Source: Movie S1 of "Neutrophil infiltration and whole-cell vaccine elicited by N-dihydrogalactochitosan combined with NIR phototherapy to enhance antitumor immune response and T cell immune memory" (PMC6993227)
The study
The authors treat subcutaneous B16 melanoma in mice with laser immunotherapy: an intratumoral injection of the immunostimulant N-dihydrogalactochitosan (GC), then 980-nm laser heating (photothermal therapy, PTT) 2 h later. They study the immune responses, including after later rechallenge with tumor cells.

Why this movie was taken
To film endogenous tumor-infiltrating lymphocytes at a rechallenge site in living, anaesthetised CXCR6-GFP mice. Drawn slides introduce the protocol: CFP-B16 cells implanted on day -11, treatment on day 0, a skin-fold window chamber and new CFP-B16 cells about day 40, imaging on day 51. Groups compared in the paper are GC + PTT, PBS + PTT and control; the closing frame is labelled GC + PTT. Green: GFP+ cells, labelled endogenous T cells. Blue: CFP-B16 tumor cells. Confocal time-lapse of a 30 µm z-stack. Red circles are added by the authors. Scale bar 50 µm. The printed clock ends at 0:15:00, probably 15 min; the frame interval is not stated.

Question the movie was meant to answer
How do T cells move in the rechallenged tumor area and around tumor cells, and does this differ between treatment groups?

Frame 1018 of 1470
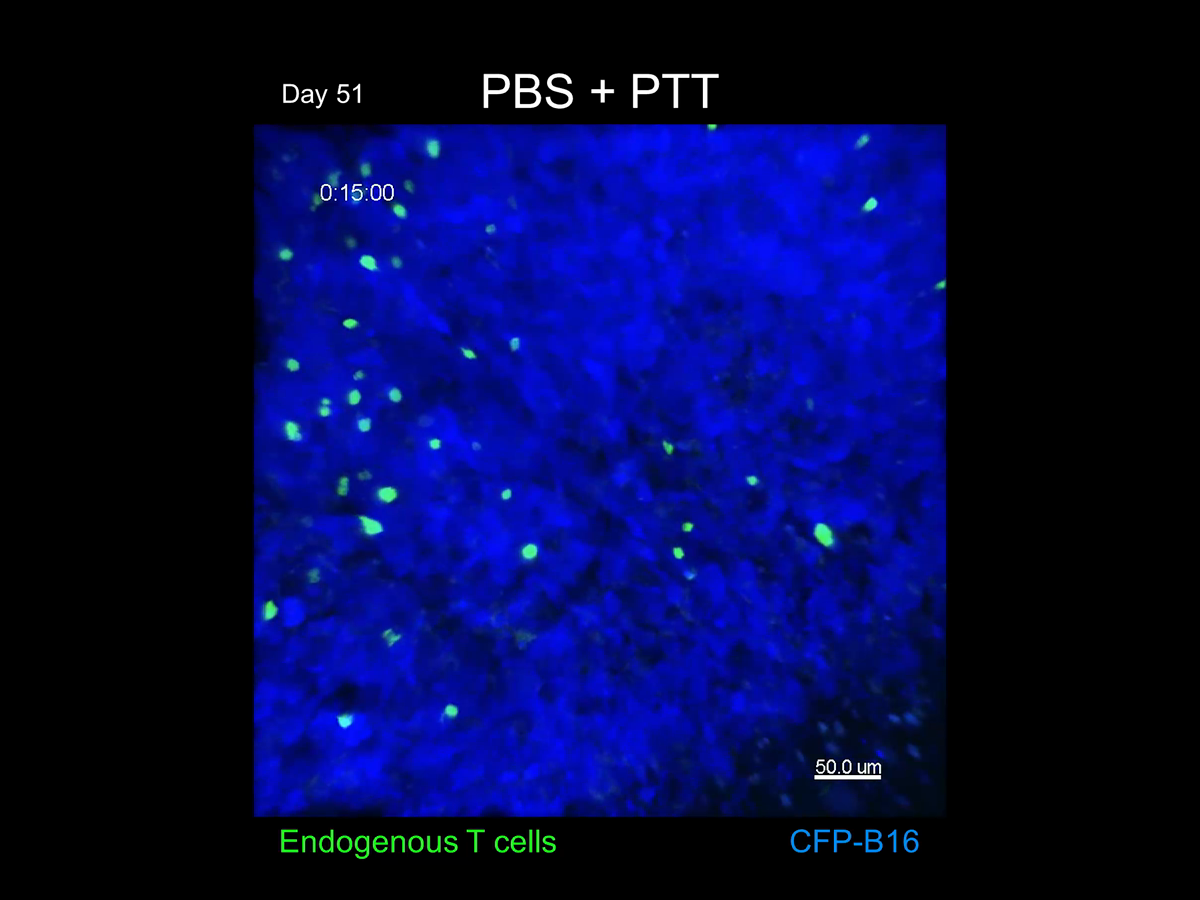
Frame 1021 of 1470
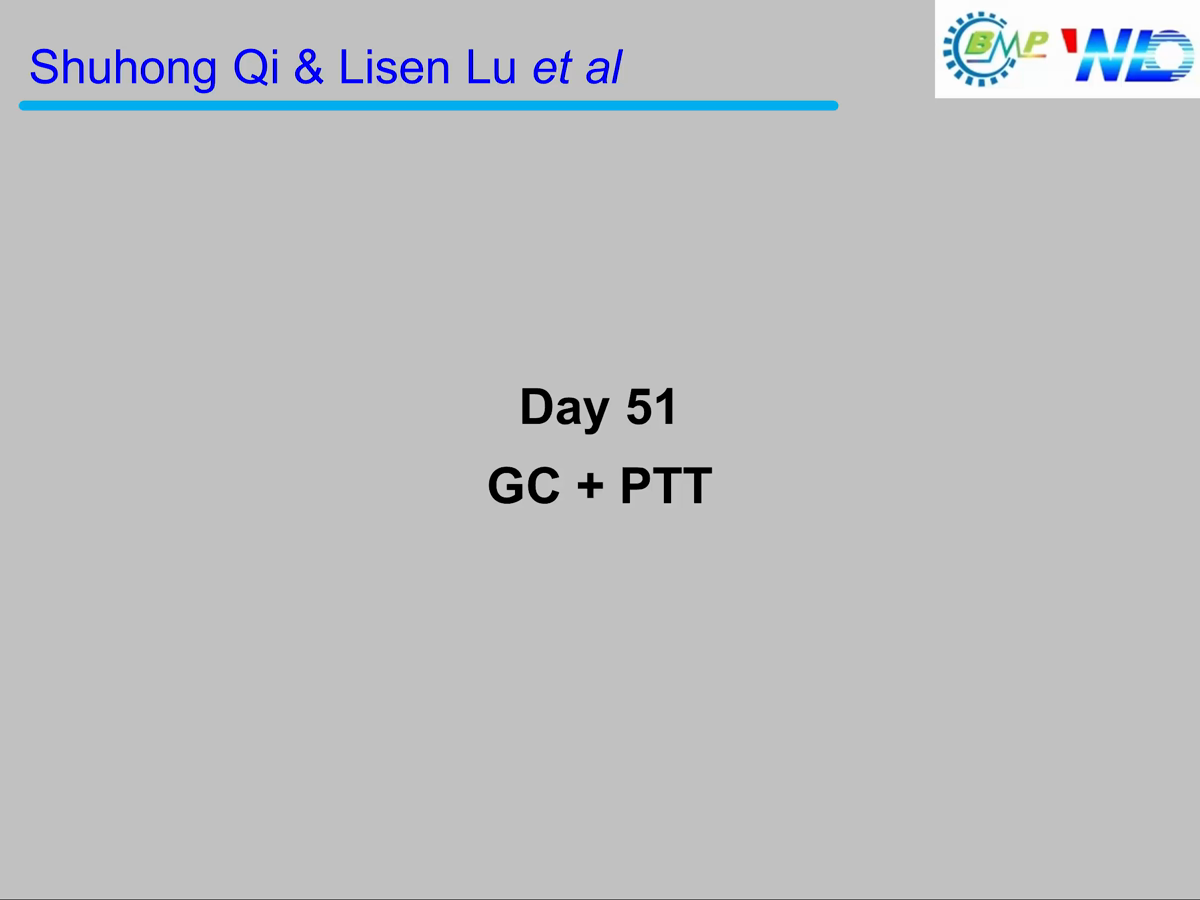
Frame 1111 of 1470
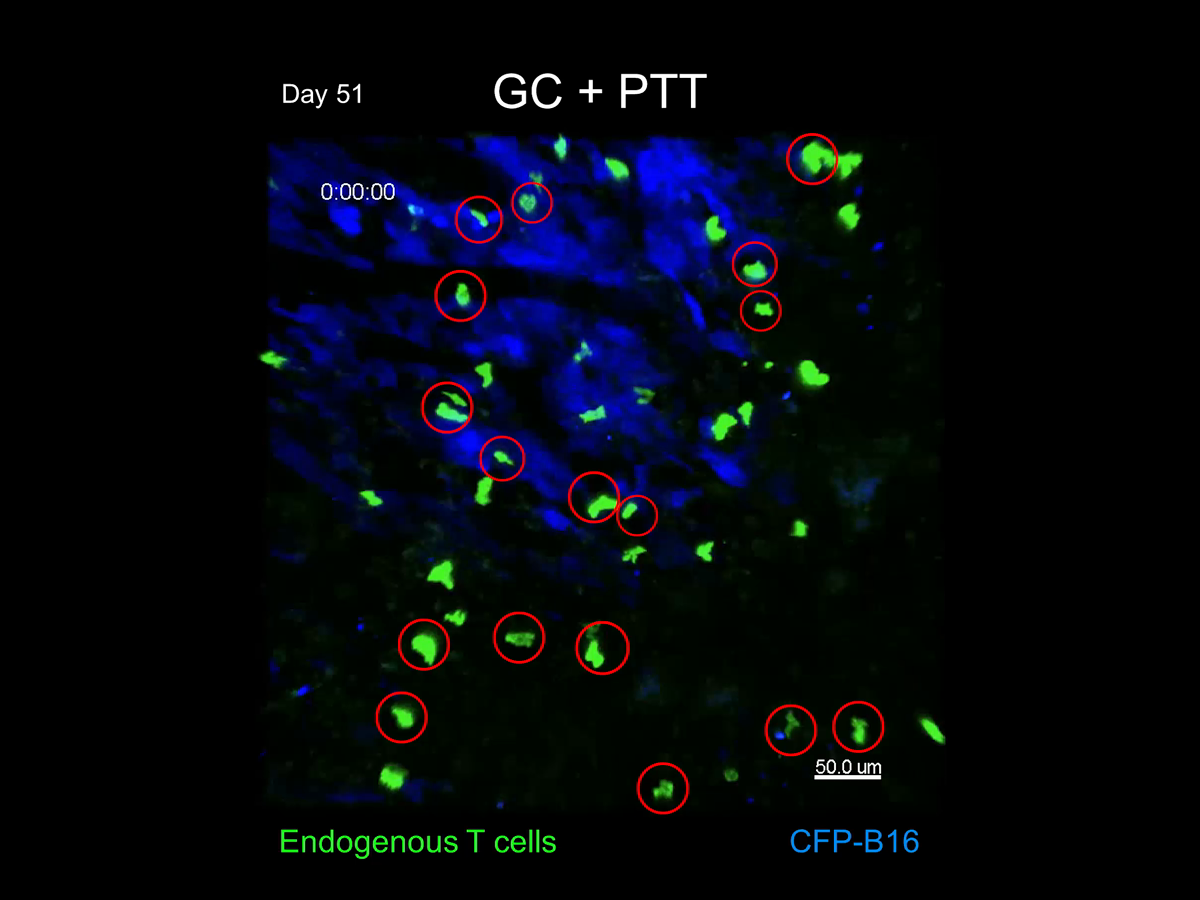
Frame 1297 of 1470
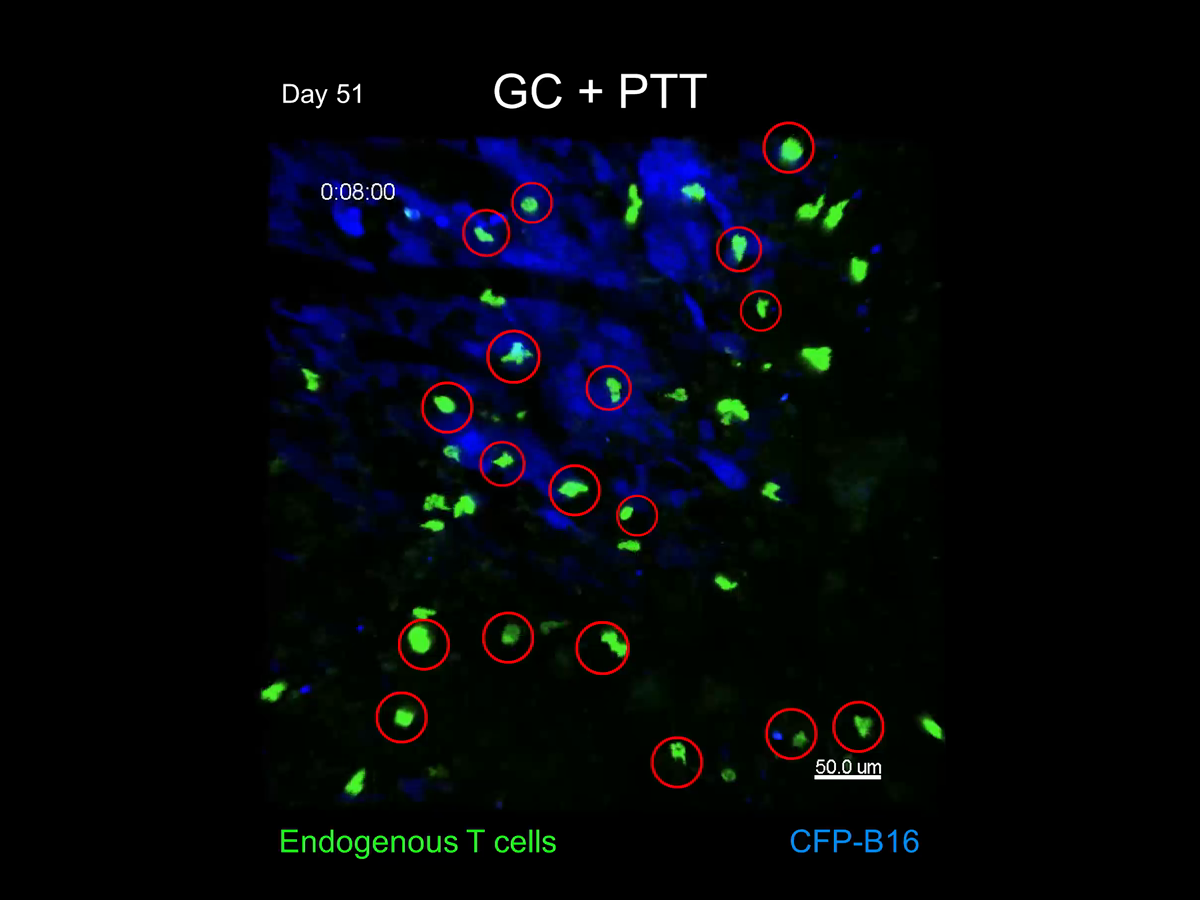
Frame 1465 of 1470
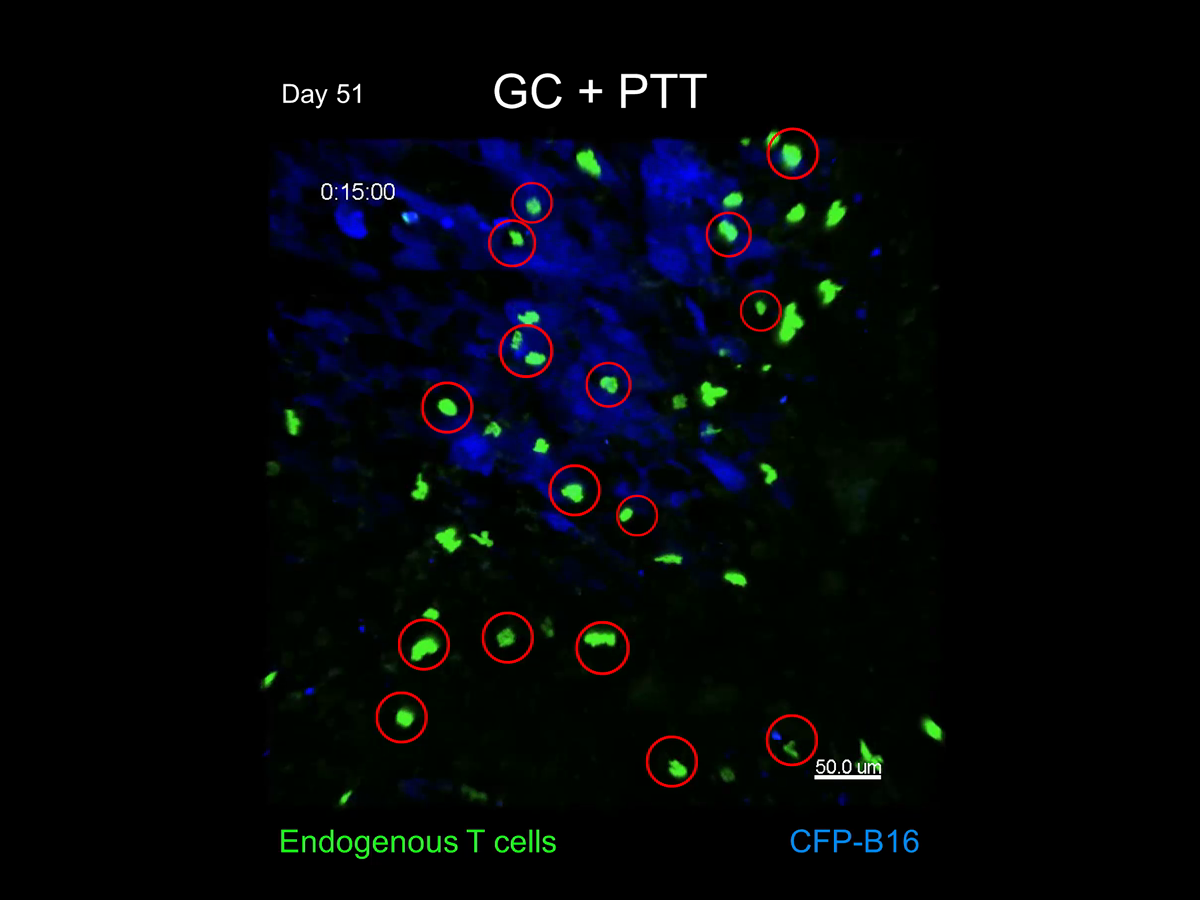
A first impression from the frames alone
Two GFP+ cells hold station around what looks like one shared CFP+ body, with a third arriving. Seen: two GFP+ cells converge by 6:00. At 8:00–9:30 they form one overlapping mass with mixed GFP and CFP signal. By 11:30 they are separate bodies again, with a CFP-bright spot between or beside them, and they stay close to it until 15:00 while a third GFP+ cell comes near. The notes read this as contact between two T cells. The retained CFP+ spot suggests they may instead be held by one tumor cell or tumor fragment. Known: in other studies several T cells can contact the same tumor target, and their sublethal hits can add up. Inference: this could be cooperative engagement, uptake of CFP by a lymphocyte, or simple overlap in a 30 µm projection.

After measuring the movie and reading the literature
Two immune cells stop at one tumor spot
In one treated mouse, two immune cells came from opposite sides to the same pre-existing bright tumor spot, slid past each other and stayed near it for about nine minutes, but contact with the spot, cooperation and killing were not shown.

No z-planes, death reporter or longer record exist here, so contact, cooperation and killing cannot be tested. Two tests of a general link to tumor signal came out negative: only 1 of 8 sites where two cells dwell together lies on a bright CFP body, and cell speed does not depend on local CFP (298 steps, rho 0.01). What follows is about one pair.

The pair is real, but the first reader's account needs three corrections. First, the CFP body is there from time zero, about six minutes before the cells reach it, and stays nearly fixed in the tissue. The cyan at 8-9.5 min is this body displayed together with GFP: its blue barely changes while green cover rises from 0 to 91%. Mixed colour proves neither contact nor uptake.

Second, the cells do not simply meet and part. A small dim cell from the right, mostly at 5-12 µm/min, slows to about 2 within 8 µm of the body. A larger bright cell comes from the lower left. Their outlines fuse from 6.5 to 10.5 min, then the dim cell leaves at upper left and the bright one at lower right: they slid past each other (identity inferred). The dim cell then stays within 9 µm of the body; the bright cell first moves off at 6-7 µm/min and ends 11-14 µm away, a looser neighbour than 'holds station' suggests.

Third, the third cell stops about 7 µm short of the dim cell. It does not join.

I still favour two cells confined at one tumor body, but at 45%. Attraction to each other or to an unseen feature is 28%, overlap or coincidence 25%, uptake 2%. The shuffle test is not significant (2 sites against a 95th percentile of 2). CFP loss is unresolved: in a fixed core the body fades after arrival more than 15 of 16 other spots, but followed by its peak it is mid-range. Paired dwell also appears in the PBS + PTT field (4 sites) and not in the sparse control (0), as cell number would predict.

The paper reports stable and confined TIL contacts; its movie circles this site and Fig. 4B shows tracks meeting there, but the passages read do not discuss shared targets; Fig. 7C only draws it. Shared targets are established: 82.6% of dying B16 cells in liver had several T cells (PMC7681101), with multi-hit killing in skin (PMC8410835). Only the setting is new.

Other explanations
1. T cell-T cell contact, or both held by an unseen third cell or matrix feature, CFP incidental (about 28%). For: 7 of 8 paired dwell sites are away from bright CFP; outlines touch for about 4.5 min. Against: they then separate by 6-10 µm and both stay near the body.

2. Projection overlap or chance coincidence, at different depths (about 25%). For: blue under green is unchanged, as independent channels would show; speed does not follow CFP; the shuffle null reaches as many as 3 sites against 2 real (mean 0.5, 95th percentile 2). Against: the dim cell's sharp slowing at the body.

3. CFP taken up by a lymphocyte (about 2%). Against: the body stays in place between the departing cells. The dim cell's blue is below what that tissue held before (117 against 177, later 88 against 161). For: the bright cell's blue is 13-27 units higher than that tissue before arrival, but GFP pixels in the lower, mostly CFP-poor area read about 42.

4. Damage or killing of the target in view (under 5%, may coexist). For: fixed-core fade after arrival exceeds 15 of 16 controls. Against: peak-following gives a mid-range value, and fading at fixed thresholds starts before contact.

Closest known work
NEAREST: PMC7681101 (opened, passages; transferred OT-I T cells, B16 with caspase-3 sensor, liver): 82.6% of dying tumor cells were contacted by several T cells, 68.6% by 2-3; contact 49.4 min with antigen, 3.9 min without. Same: several T cells at one B16 cell in vivo. Differs: transferred cells, liver, death reporter. Left as new here: only the setting (endogenous GFP+ cells, skin rechallenge after laser immunotherapy) in one pair.

PMC8410835 (opened, passages): additive cytotoxicity, sequential or simultaneous contacts by several T cells before B16F10 death, with intravital skin tumors. Differs: transferred OT1 cells, damage reporters, hours.

PMC5173323 (opened, passages): CXCR6-GFP mice with CFP-B16 windows; endogenous T cells arrest and form long contacts. Differs: treatment; no paired contact in the passages read.

PMC6143661 (opened, passages): ICAM-1/LFA-1 T cell aggregates of 4 or more in tumors; relevant to rival 1. Differs: larger clusters.

PMC7669268 (abstract only): T cell swarming; not shown here.

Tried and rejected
CFP uptake: unsupported. Mixed colour as proof of contact: rejected. General link between pairing or slowing and CFP: tested and not found (1 of 8 sites; rho 0.01). CFP loss after contact: conflicting (fixed core below 15 of 16 controls, tracked peak mid-range), left open. Shrinkage at fixed thresholds (area above 160 from 414 to 52 px) begins before contact, while the field's 95th percentile falls about 26%. A green-area dwell test was discarded because the target itself failed its threshold (2 stacks). Being among the top 0.05% of nest positions was chosen after seeing the event. Shuffle null: 2 real sites against mean 0.5, 95th percentile 2, maximum 3: not significant, ignores uneven density, and the tracker's median speed (4.6 µm/min) exceeds the paper's.

